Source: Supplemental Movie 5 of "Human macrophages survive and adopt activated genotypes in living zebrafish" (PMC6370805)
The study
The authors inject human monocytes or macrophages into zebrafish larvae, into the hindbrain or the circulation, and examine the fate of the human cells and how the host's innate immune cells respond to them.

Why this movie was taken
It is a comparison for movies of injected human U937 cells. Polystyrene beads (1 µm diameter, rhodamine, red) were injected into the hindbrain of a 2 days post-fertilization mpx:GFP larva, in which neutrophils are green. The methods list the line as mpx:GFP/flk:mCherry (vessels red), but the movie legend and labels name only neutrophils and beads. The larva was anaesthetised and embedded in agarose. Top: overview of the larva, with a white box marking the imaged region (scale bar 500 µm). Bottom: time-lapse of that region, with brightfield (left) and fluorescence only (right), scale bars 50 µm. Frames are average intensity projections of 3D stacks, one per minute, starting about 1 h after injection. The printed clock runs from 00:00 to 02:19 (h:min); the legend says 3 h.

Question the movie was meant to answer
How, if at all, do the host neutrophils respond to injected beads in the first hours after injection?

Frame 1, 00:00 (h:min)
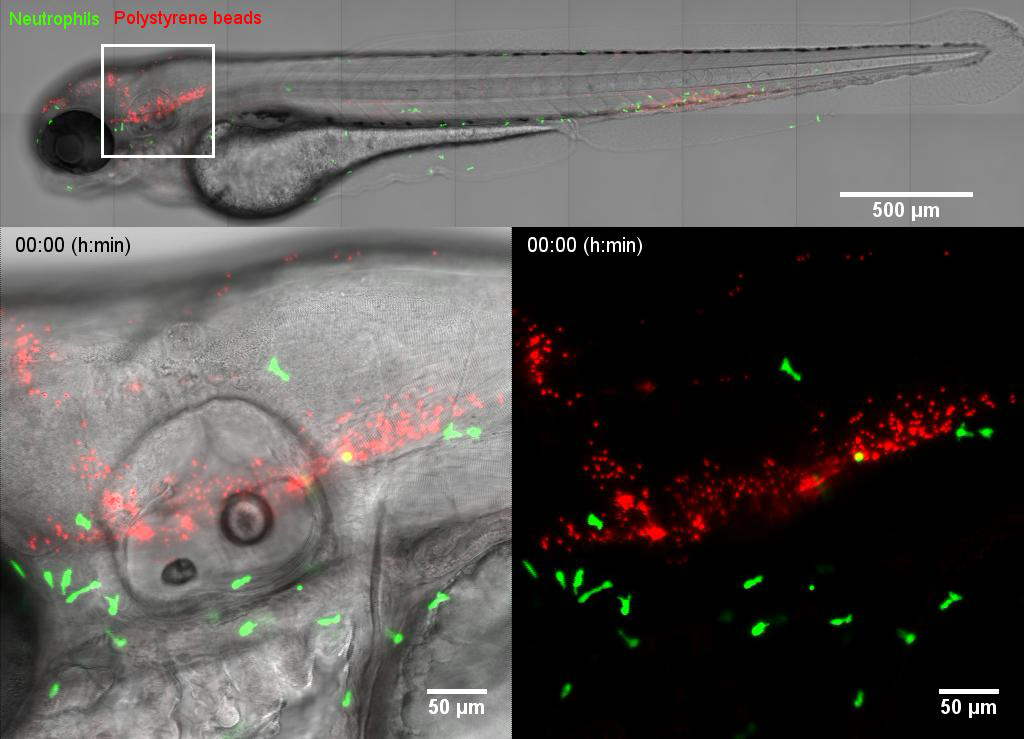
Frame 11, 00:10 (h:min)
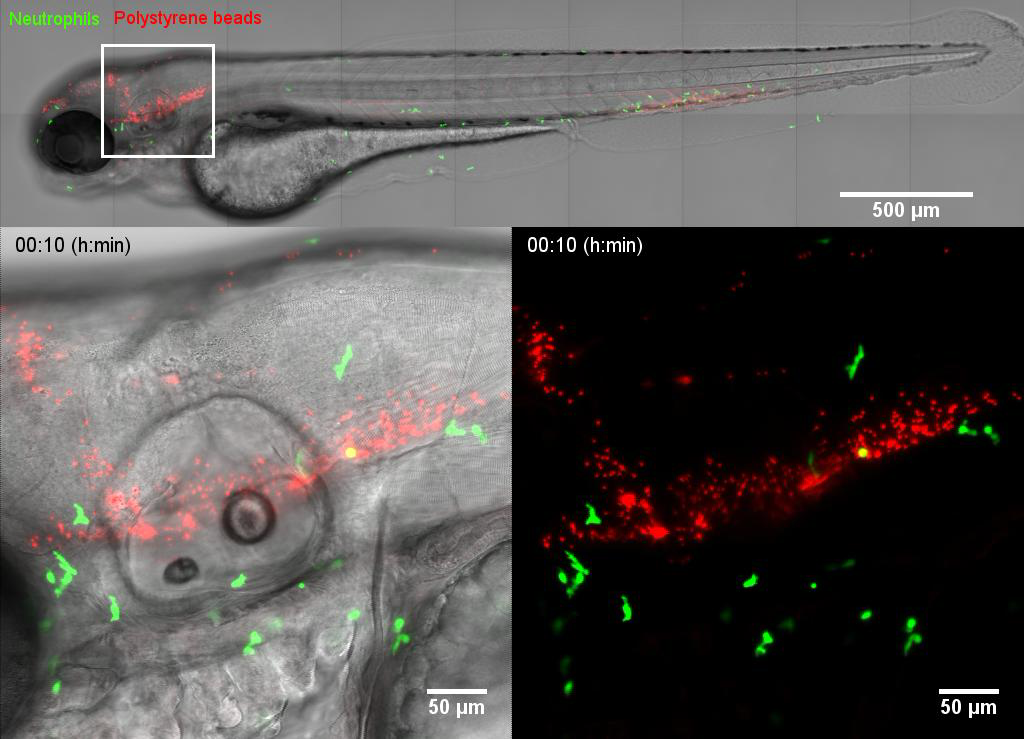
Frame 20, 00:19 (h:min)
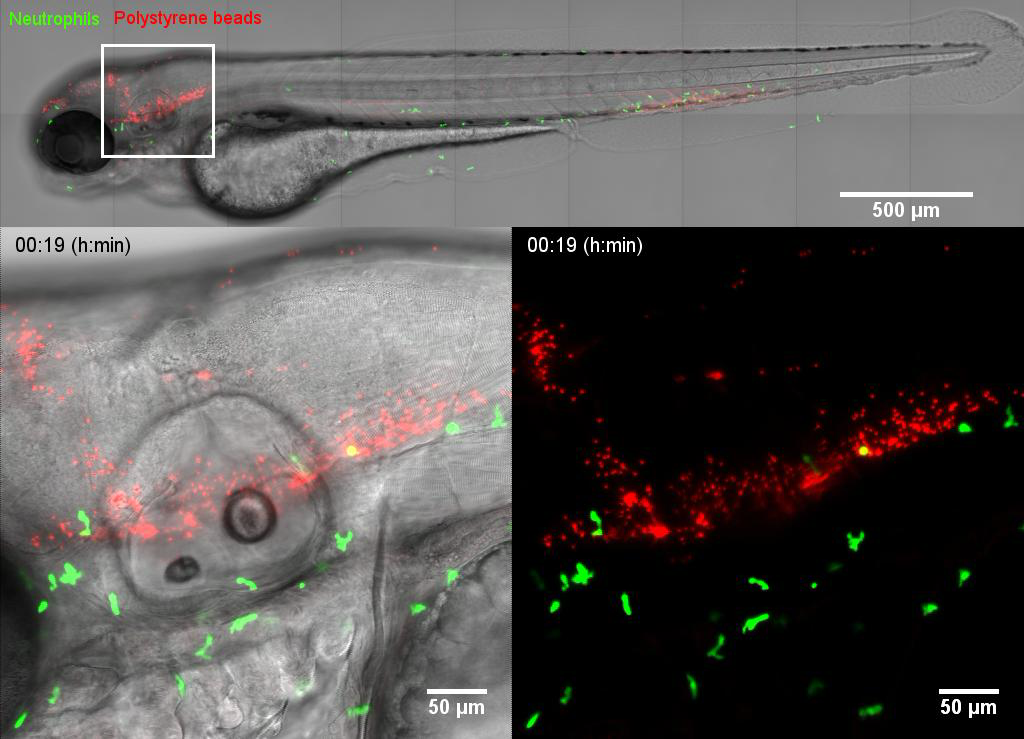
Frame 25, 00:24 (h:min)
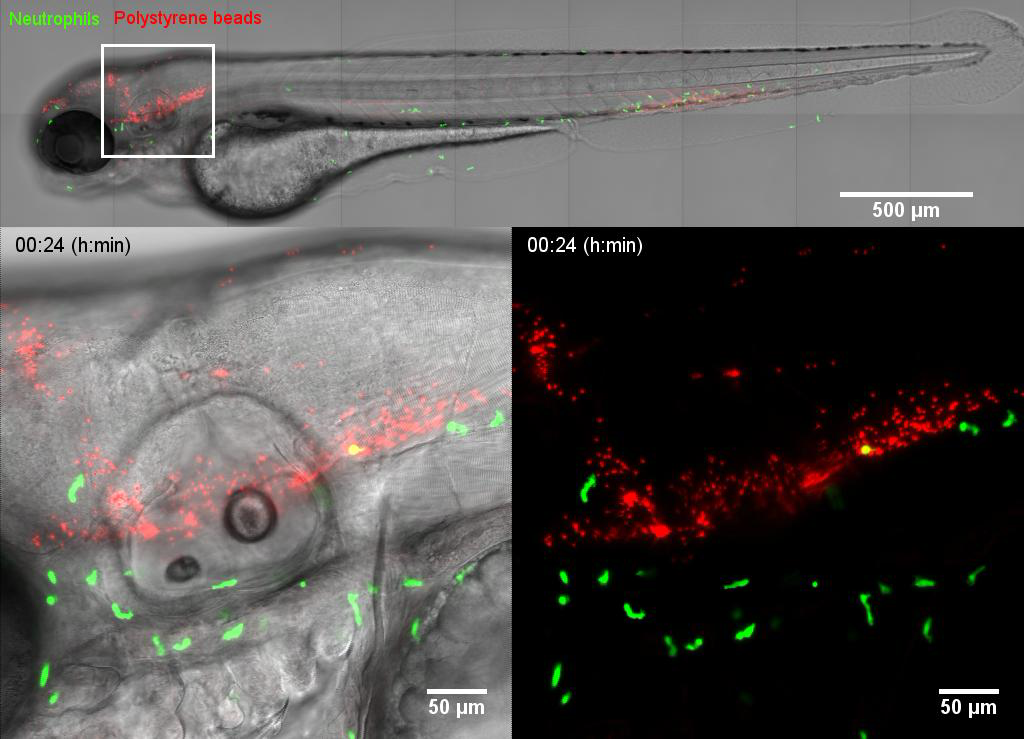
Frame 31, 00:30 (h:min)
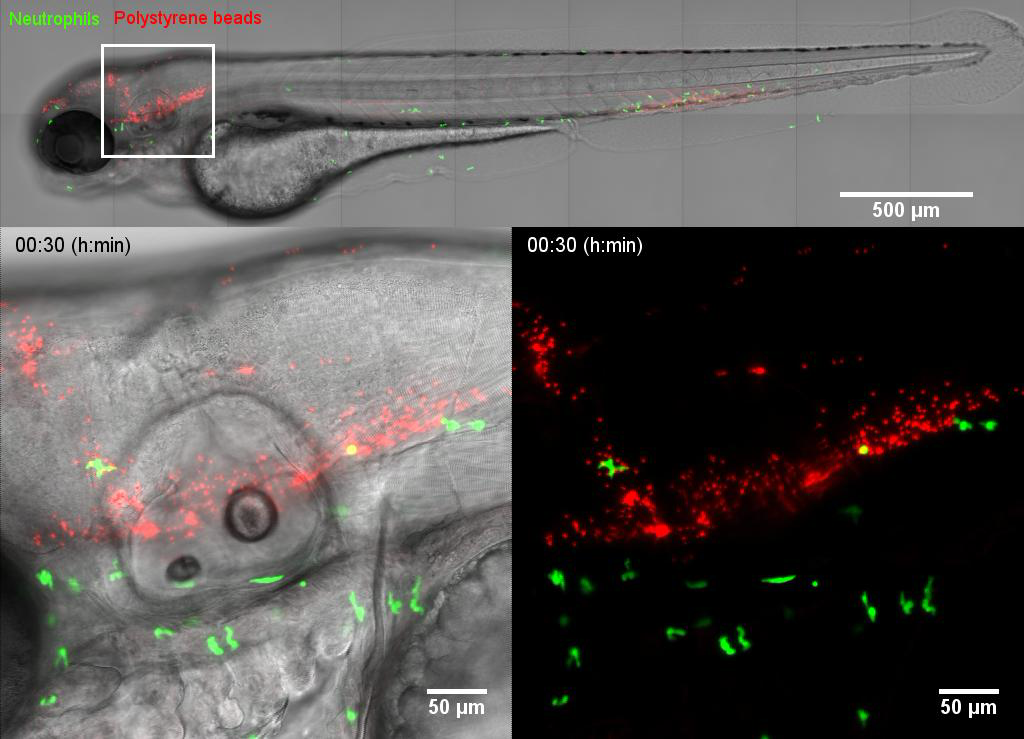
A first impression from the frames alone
A string of beads moves tailward as one rigid unit and speeds up together. Seen: a clump, a smaller clump behind it and several single beads ahead all slide tailward along one straight line, while the main band and its bright clumps stay fixed, so this is not sample drift. The gap between the two clumps stays about the same (roughly 25-30 µm) from about 00:30 to 00:59. My reading of the sheets puts the leading clump at about 3 µm/min in the first half hour and above 4 µm/min by about 01:00. Inference: if speed depended on position along a flow channel, beads ahead should pull away from those behind. Equal acceleration at fixed spacing points to a shared carrier, such as a strand, mucus thread or sheet, being pulled or advanced. From other work, cilia-driven cerebrospinal fluid is far faster. The Reissner fibre, which runs from the ventricles into the central canal, is a plausible but unproven carrier. If so, inert beads could report fibre transport.

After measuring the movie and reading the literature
Beads ride tailward together, likely on a fibre
In one fish larva, eight spots of tiny plastic beads in the hindbrain glide tailward along nearly the same line for two hours, almost keeping their spacing and changing speed together, as if stuck to a moving thread, possibly the Reissner fibre.

What carries the beads was not tested: nothing in this movie labels a fibre, depth is lost in projection, and it is one larva. The other bead larva shows no such row (0 of 1), although few isolated beads lie in the right place there, and an automated comparison returned nothing.

The movement itself is real. A sparse row above the ear slides tailward while the main bead bands stay put. After removing a small smooth drift, I tracked five spots until they left the field, over 224-337 µm. They share one line to within about 0.6 µm, and speed up together from about 3 µm/min in the first half hour to nearly 6 at minute 65.

The first reader missed the best test. A second train of three faint beads follows on nearly the same line, 110-122 µm behind the last spot of the first. It crosses at 4.5-5.2 µm/min the stretch where the first train had moved at 3. Over both trains, time explains 84% of the variance in speed and position 36%. All 8 of 8 spots move one way only. Beads drifting in a steady flow should instead repeat the same speed at the same place, and published canal flow is micrometres per second and two-directional. A shared carrier is the best reading.

Rigid is too strong a word. All 5 of 5 intervals tested lengthened, by 5-12%, and at minute 65 the second train was slower than the first (4.7-5.2 against 5.7-5.8). The second train's line also departs from the first by up to about 3 µm along the path. Real strain, or a path tilting into the imaging plane, could do this.

The Reissner fibre is the likeliest carrier by inference. At this age it lies free of the hindbrain floor and runs straight toward the central canal, is under tension, and is said to creep tailward. Against it, 5 µm/min is fast beside mammalian rates, and the paper on zebrafish fibre motion could not be opened. Injection debris, or a fibre loosened by the needle, would look much the same.

The source paper uses the movie only to say that neutrophils do not cluster at beads; Fig. 6 shows no beads. Tailward fibre movement is known; apparent bead cargo with a shared change in speed is what is left as new. Beads in a larva with tagged SCO-spondin, and in a scospondin mutant, would decide.

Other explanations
1. Free beads carried by CSF flow (about 4%): central-canal bead speeds are about 5 µm/s and two-directional at 30 hpf (PMC6989091), some 60 times faster. Speed here follows time better than place. The slight lengthening is the one feature that favours it. A slow flow changing everywhere at once is not strictly excluded.
2. Mucus, debris or another strand from the injection, pulled by cilia (about 15%): same kinematics; a second train on nearly the same line mildly favours a long established thread (inference).
3. A Reissner fibre cut or loosened by the needle and dragged tailward (about 15%, inside the 70%): would explain the high, changing speed. Elastic recoil is too fast to be this (up to 700 µm/s).
4. Unlabelled cell, process or vessel (about 5%): no green cell moves with the row in the sheets viewed; not otherwise tested. Vessels named in the Methods line are not labelled in the movie.
5. Drift, growth or processing artefact (about 1%): the static bead bands do not follow.
Remainder (about 5%): something else.

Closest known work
Nearest opened: PMC10617989. Same: states the larval zebrafish fibre shows slow continual rostrocaudal movement (citing Troutwine 2020) and is under tension. Differs: GFP-tagged fibre, no bead cargo in the passages read.
Left as new: inert 1 µm beads apparently carried as a row, with a shared change of speed, in one larva.
Troutwine 2020 (PMC7891109): attempted, not available; it may contain rates or cargo that would remove the novelty.
PMC12812919 (opened): straight hindbrain fibre at 48 hpf; no transport rate in the passages read.
PMC6089837 (opened) and PMC6989091 (opened): 20 nm beads in brain ventricles reporting fast bidirectional flow; free beads, not a row. The latter filters out stuck particles.
PMC8487547 (opened): conveyor-belt growth, 10%/day mouse, 7% rat, 1% carp.
PMC8826430, PMC9464966, PMC7591253 (opened): no bead cargo or rate in the passages returned.
Searches for particles riding the fibre returned none by title or opening.

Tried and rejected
Sample drift, duplicate frames. Position-dependent flow as the main cause of acceleration. Automatic search for moving rows in Movies 5 and 6 gave no output and counts for nothing; the Movie 6 negative rests on sheets and kymographs, a method that does show the rows in Movie 5. The two beads of D could not be tracked apart, so D is one spot. Stretch versus tilt needs the 3D stacks. The zebrafish fibre rate was not found in open text.

